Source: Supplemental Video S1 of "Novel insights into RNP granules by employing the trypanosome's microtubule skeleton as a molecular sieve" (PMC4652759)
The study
The authors develop a two-step fractionation of procyclic Trypanosoma brucei (Lister 427), intended to enrich starvation stress granules, and analyse the protein and mRNA content of the fraction. Cells are starved in PBS (usually 120 min) and lysed with Triton X-100, which leaves the cage of microtubules under the plasma membrane intact; salt (about 283 mM NaCl) is then added to depolymerise the microtubules.

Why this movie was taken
It is a microscopy control of the fractionation, taken after the salt step. Green is PABP2-eYFP (poly(A) binding protein 2 tagged at its endogenous locus), used as the stress granule marker. One panel, one fluorescence channel, apparently a single focal plane of the preparation on a slide; 100 frames. No clock, scale bar or label is printed, and frame interval and pixel size are not given. The sample is most likely from starved cells, but the file does not say so; the exact fraction imaged is also not stated.

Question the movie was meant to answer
In what form, and where, is the PABP2-eYFP signal found after the microtubule skeleton has been treated with salt?

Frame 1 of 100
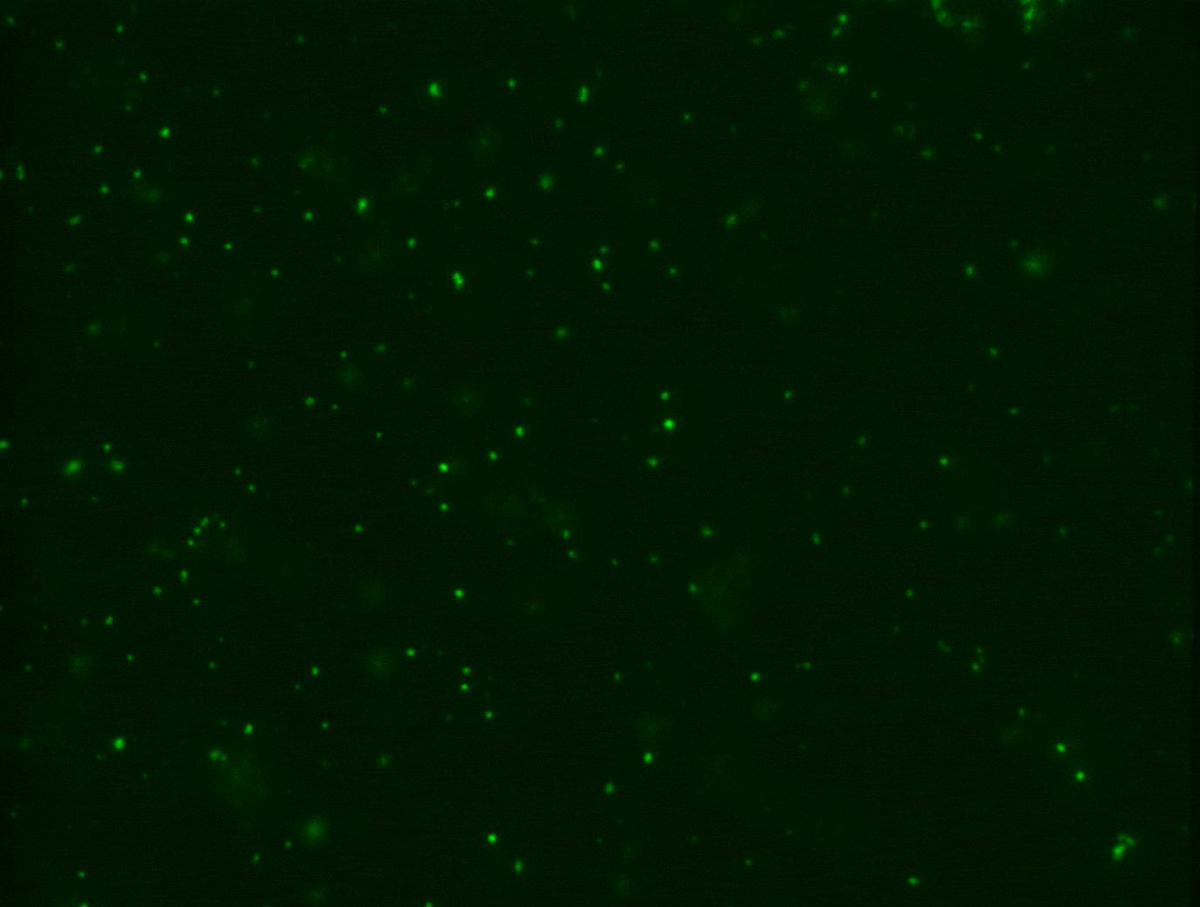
Starved procyclic trypanosomes shut down most translation and gather most of their mRNA, with proteins such as PABP2, into cytoplasmic stress granules (PMC6075789). PABP2 binds poly(A) tails, so PABP2-eYFP probably reports mRNPs here, although it shows the protein and not the RNA itself. In the living cell a cross-linked corset of microtubules lies under the plasma membrane. Triton dissolves the membranes and lets soluble protein escape, while the corset should hold back particles too large to pass between its microtubules. Salt should then dismantle the cage, and the movie asks whether granules survive and come free.

In this frame PABP2 sits in many discrete particles over a low background, so at least part of it remains in assemblies that withstand detergent and salt; soluble PABP2 has probably been washed away or diluted. Most particles lie singly across the preparation rather than grouped in trypanosome-shaped sets, as expected if the cages have opened. A few form pairs, clumps or a short curved row, which could be granules still held by cell remnants or stuck together after release. Faint, broad spots are probably particles above or below focus. Without a label for the corset, and from one still, free and tethered granules cannot be told apart; their movement should help.

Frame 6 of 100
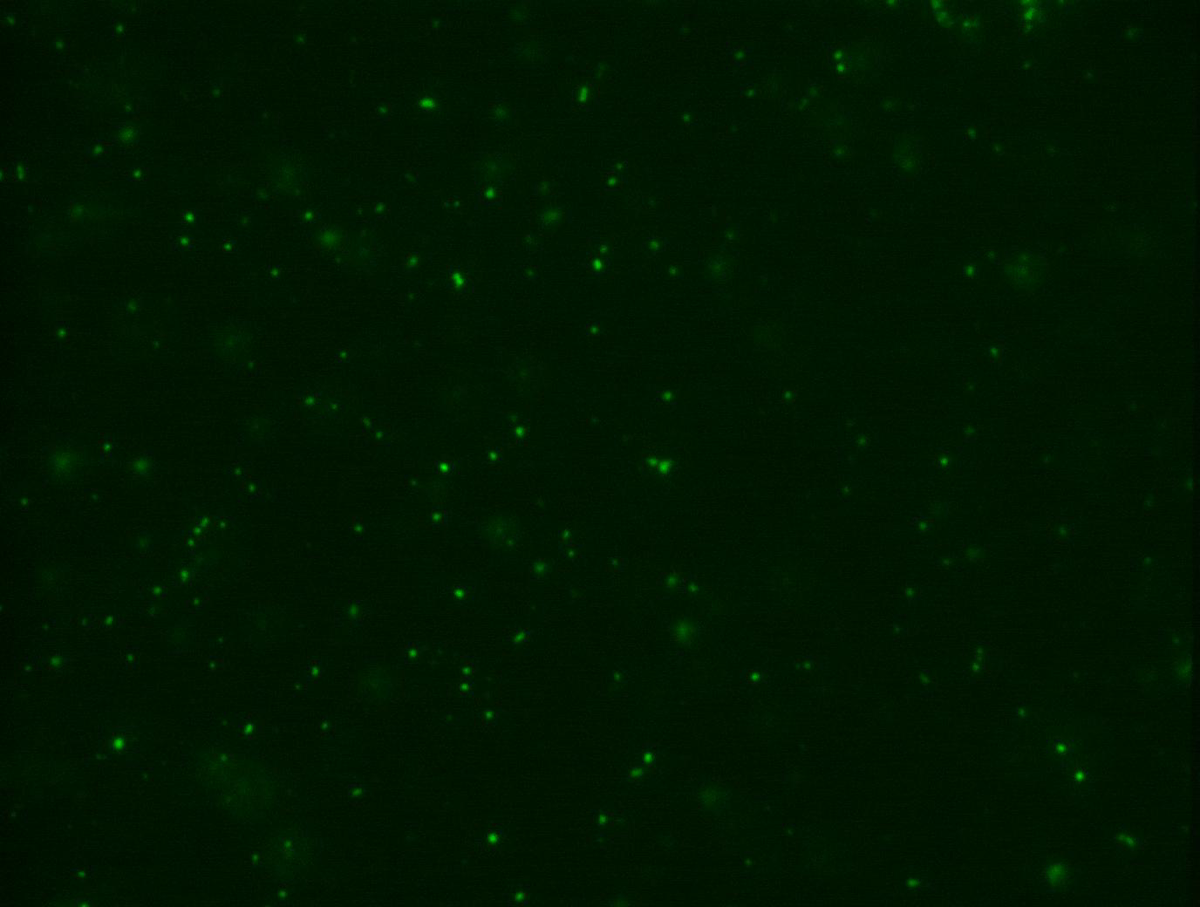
Salt treatment has left some PABP2 assemblies free in the fluid. Over these five intervals, particles wander by different amounts, as expected of Brownian motion, but as a population they also drift downward and slightly left, by somewhat more than half a granule's width per frame. A slow fluid flow therefore adds to diffusion; active transport is implausible in a detergent extract. One bright granule moves down to a stationary neighbour and now touches it, though a single frame cannot show whether they stick. Another leaves its partner near the lower right, toward the lower left, and blurs as it moves out of focus, so that apparent clump was probably just two granules close together. A bright elongated particle near the top shifts slightly and turns while staying whole, which suggests a joined pair or an irregular granule.

Many other granules, including the short curved row, hold their positions against the drift. They are probably stuck to the glass or held by cell remnants; without a corset marker, immobility cannot show which. Moving granules stay compact, with no visible sign of dissolving over this interval.

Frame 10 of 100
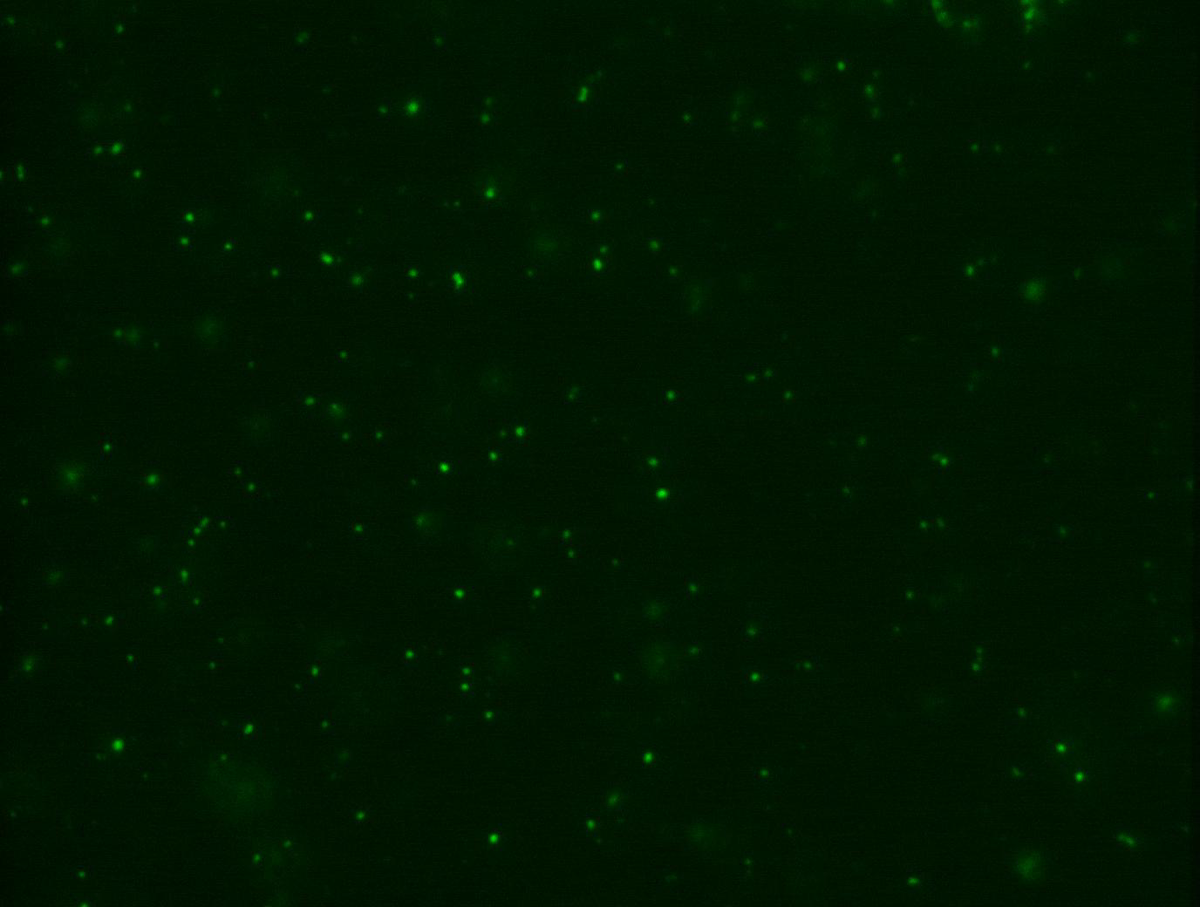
The bright PABP2 granule that had reached a stationary neighbour has now moved clear of it, while the neighbour has stayed in place. Their contact, or overlap in projection, therefore did not become a lasting bond. This fits granules meeting by diffusion and slow flow without readily coalescing, although one encounter says little about the whole preparation.

The free granules also diffuse in depth. One broad, dim spot sharpens as it nears the focal plane and remains compact, while another sharpens briefly and then spreads and fades. Focus explains these changes better than granules assembling or dissolving. The elongated particle near the top keeps wandering, changes its apparent orientation, and now looks round and bright, probably because it has turned nearly end-on, so it still seems to move as one unit.

The curved row and several close pairs hold their arrangement while free granules are carried past them, mostly downward. Staying put against a gentle current supports local attachment, to glass or to cell remnants.

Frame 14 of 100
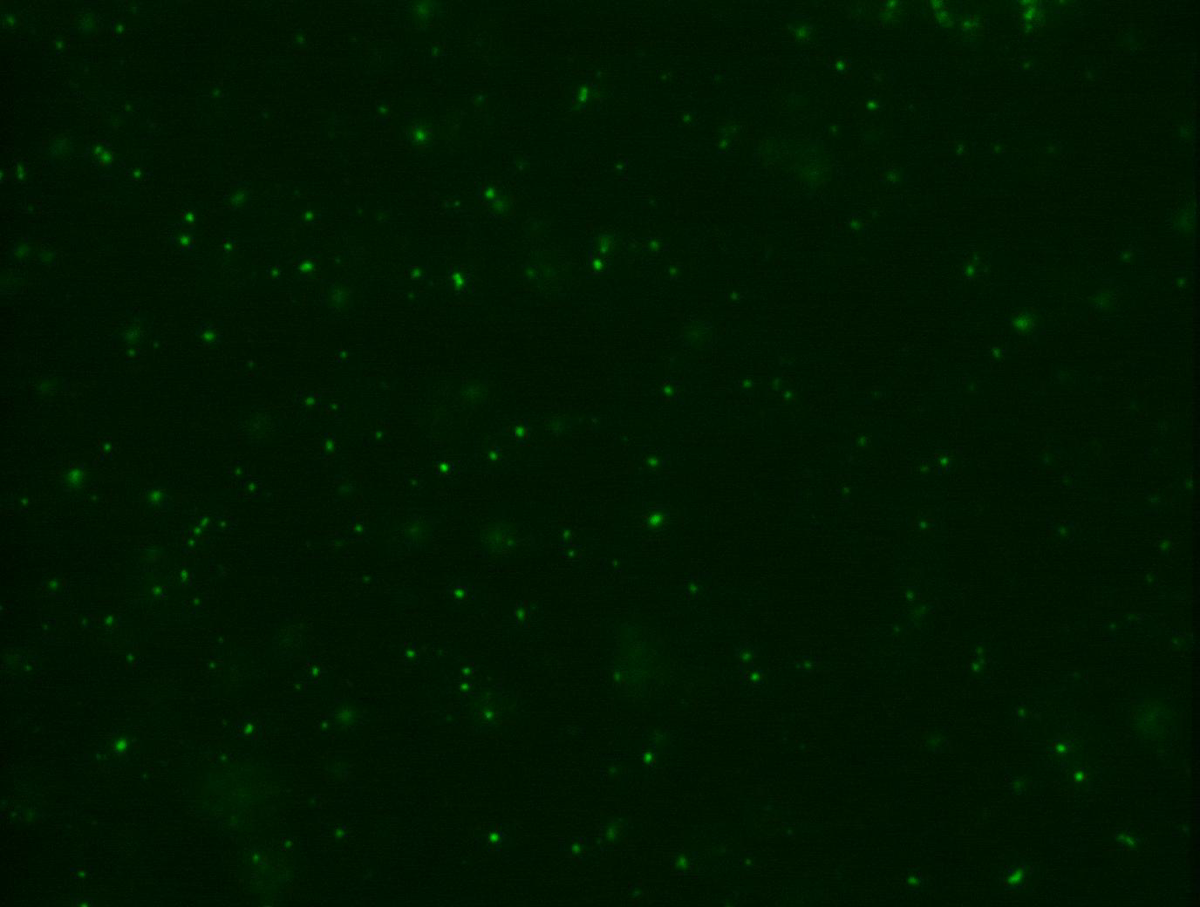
The released PABP2 assemblies go on diffusing in three dimensions and keep their integrity. The bright particle near the top, which looked round, is briefly elongated again, blurs as it leaves the focal plane, then comes back compact. That supports a joined pair or irregular granule tumbling as one unit, and shows that its dimming was loss of focus rather than disassembly. Similarly, a broad spot near the lower right sharpens into a bright, elongated granule.

The granule that left its stationary neighbour moves farther down each frame, in the direction of the general drift, while single steps of other free granules scatter widely, so slow flow and Brownian motion act together. Another free granule drifts toward a fixed pair, blurring as the pair stays sharp. Their overlap is probably in projection at different depths, not docking.

The curved row and several close pairs remain in place. The preparation therefore still holds a mobile and an immobile population, and I see no clear exchange between them here; what anchors the immobile granules is still unresolved.

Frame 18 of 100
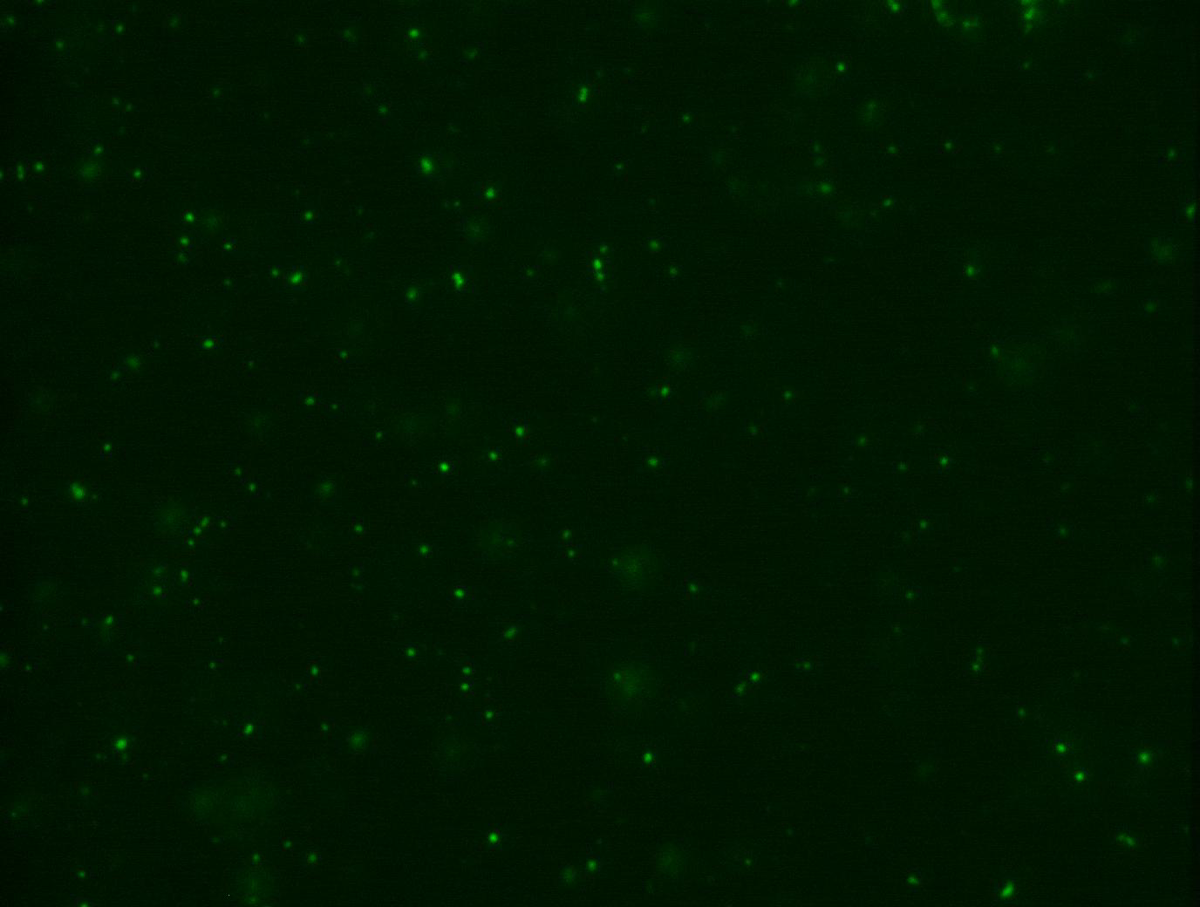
Free PABP2 granules keep diffusing in and out of the focal plane, and a few now come close to immobile ones. The granule that lay blurred over a fixed pair sharpens, reaches the lower member's side and then shifts beneath it, while the pair stays put. I called their overlap projection at different depths; the two now lie at nearly the same depth, so contact is possible. The mover still changes position, which suggests weak or no binding, though a loose tether is not excluded. Toward the lower right, another granule similarly moves round a stationary partner.

Loss and recovery of focus run in both directions: a bright granule near the centre spreads into a faint disc, while a broad spot at lower right condenses into a bright point. This argues against general dissolution. The immobile granules have dimmed evenly by only about 5% since the start, which is more likely slow bleaching than loss of PABP2.

The dense clusters at the upper edge hold their shape, and are probably aggregates or granules retained in cell remnants.

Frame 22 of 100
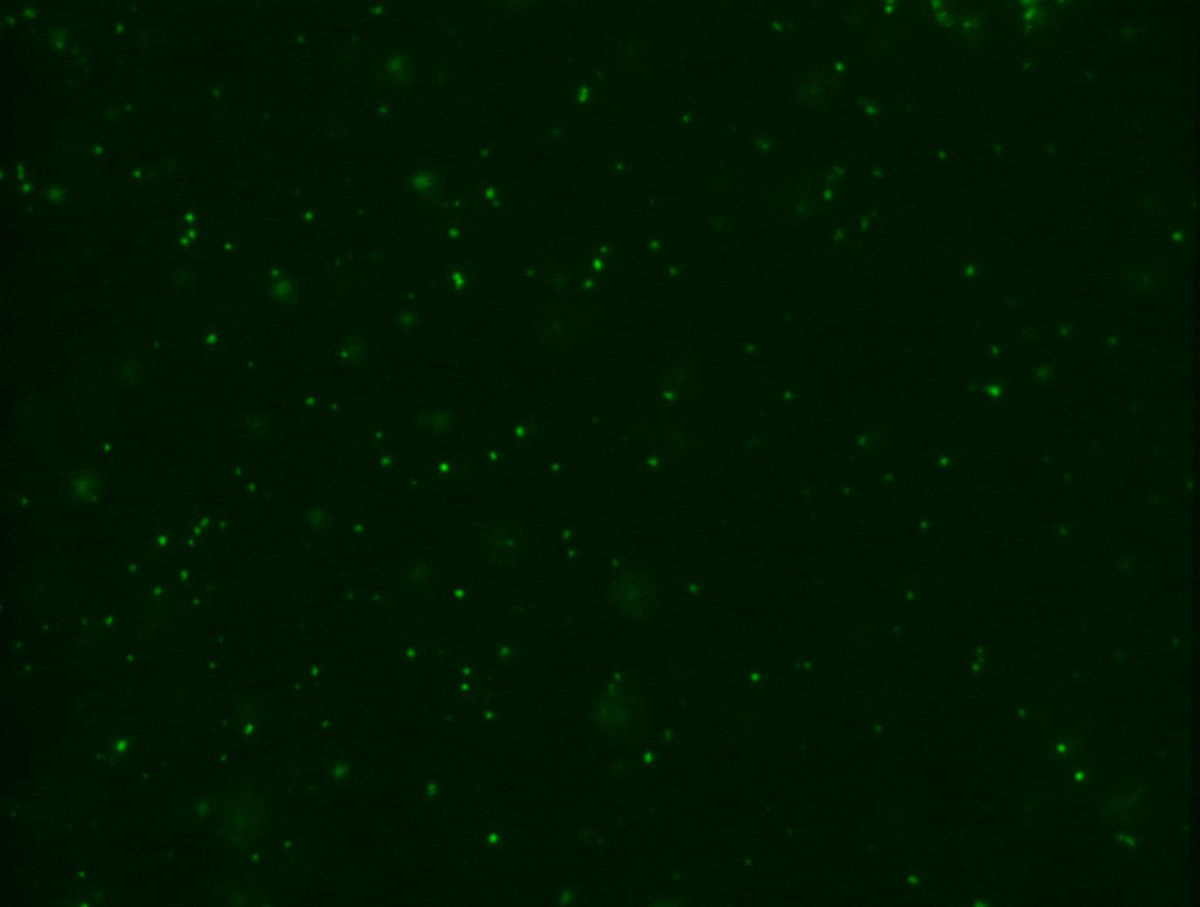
Released PABP2 granules keep diffusing in depth, and their close encounters are still mostly transient. The granule that had slipped beneath the lower member of a fixed pair has now moved clear while the pair holds, so lasting binding is unlikely there. Further down, one of two adjacent granules also leaves and its partner stays. Elsewhere on the left, a blurred granule sharpens as it passes the upper member of another immobile pair and ends between the two; a single frame cannot tell contact from attachment.

Two broad, faint discs, one beside the curved row and one at right, condense over successive frames into bright points, while several bright granules at left spread into discs. Immobile neighbours stay sharp, so the granules themselves are changing depth, rather than the whole preparation losing focus. The granule arriving beside the curved row has not visibly joined it, and the row keeps its spacing, as do the clusters at the upper edge.

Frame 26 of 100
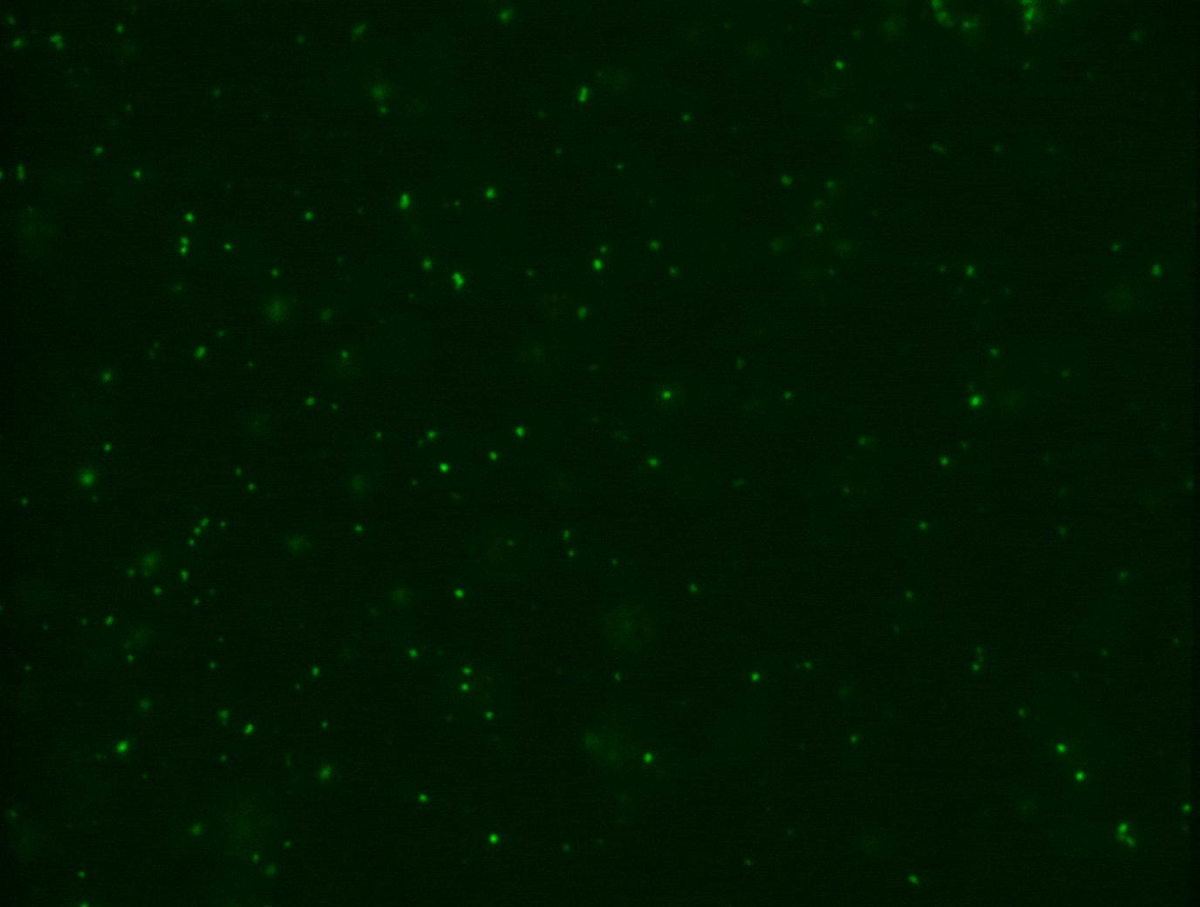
The PABP2 assemblies still diffuse intact, but one encounter now looks more persistent. The granule last seen between the members of an immobile pair on the left passes over the lower member and stays close beside it for three frames, shifting slightly each time. A weak or flexible tether, perhaps to residual cell material, would explain this; slow diffusion past it remains possible.

Other contacts break quickly. Nearby, a blurred granule sharpens against a fixed one, overlaps it, then fades out of focus and leaves its partner unchanged. The granule beside the curved row blurs and drifts away, so it did not join. At lower right, a disc condenses into a bright granule next to an immobile cluster, with binding still undecided.

A large, blurred particle at upper left comes into focus elongated, and its long axis turns by roughly a right angle within one frame interval. It is therefore free to rotate, probably as an irregular granule or small aggregate.

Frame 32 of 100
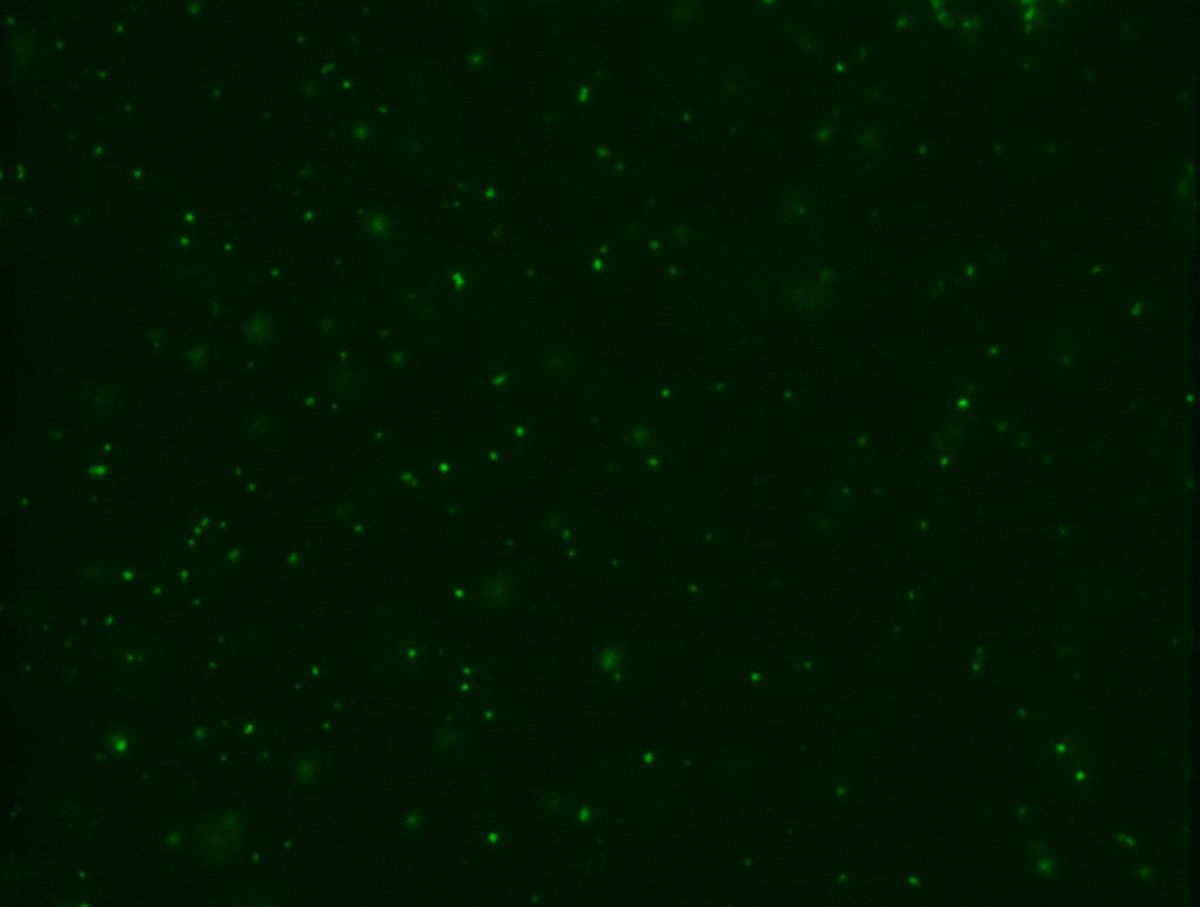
Most of the encounters between PABP2 assemblies now come apart, so free granules seem to have little tendency to stick. The granule that I thought might be weakly tethered to the lower member of an immobile pair on the left has gone by this frame, leaving the pair in place. It stayed close for several more frames first, so slow diffusion or brief, reversible binding both remain possible. At lower right, the bright granule has likewise left the fixed cluster, which is still there.

Near the centre, one apparently bright granule separates into two: one holds its position while the other moves off and blurs, so the extra brightness was overlap, not fusion. Lower down, a broad disc gradually sharpens into a compact granule close to a fixed one, a return to focus rather than new assembly. Beside the intact curved row, another drifts onto a dim stationary granule; whether it binds is undecided.

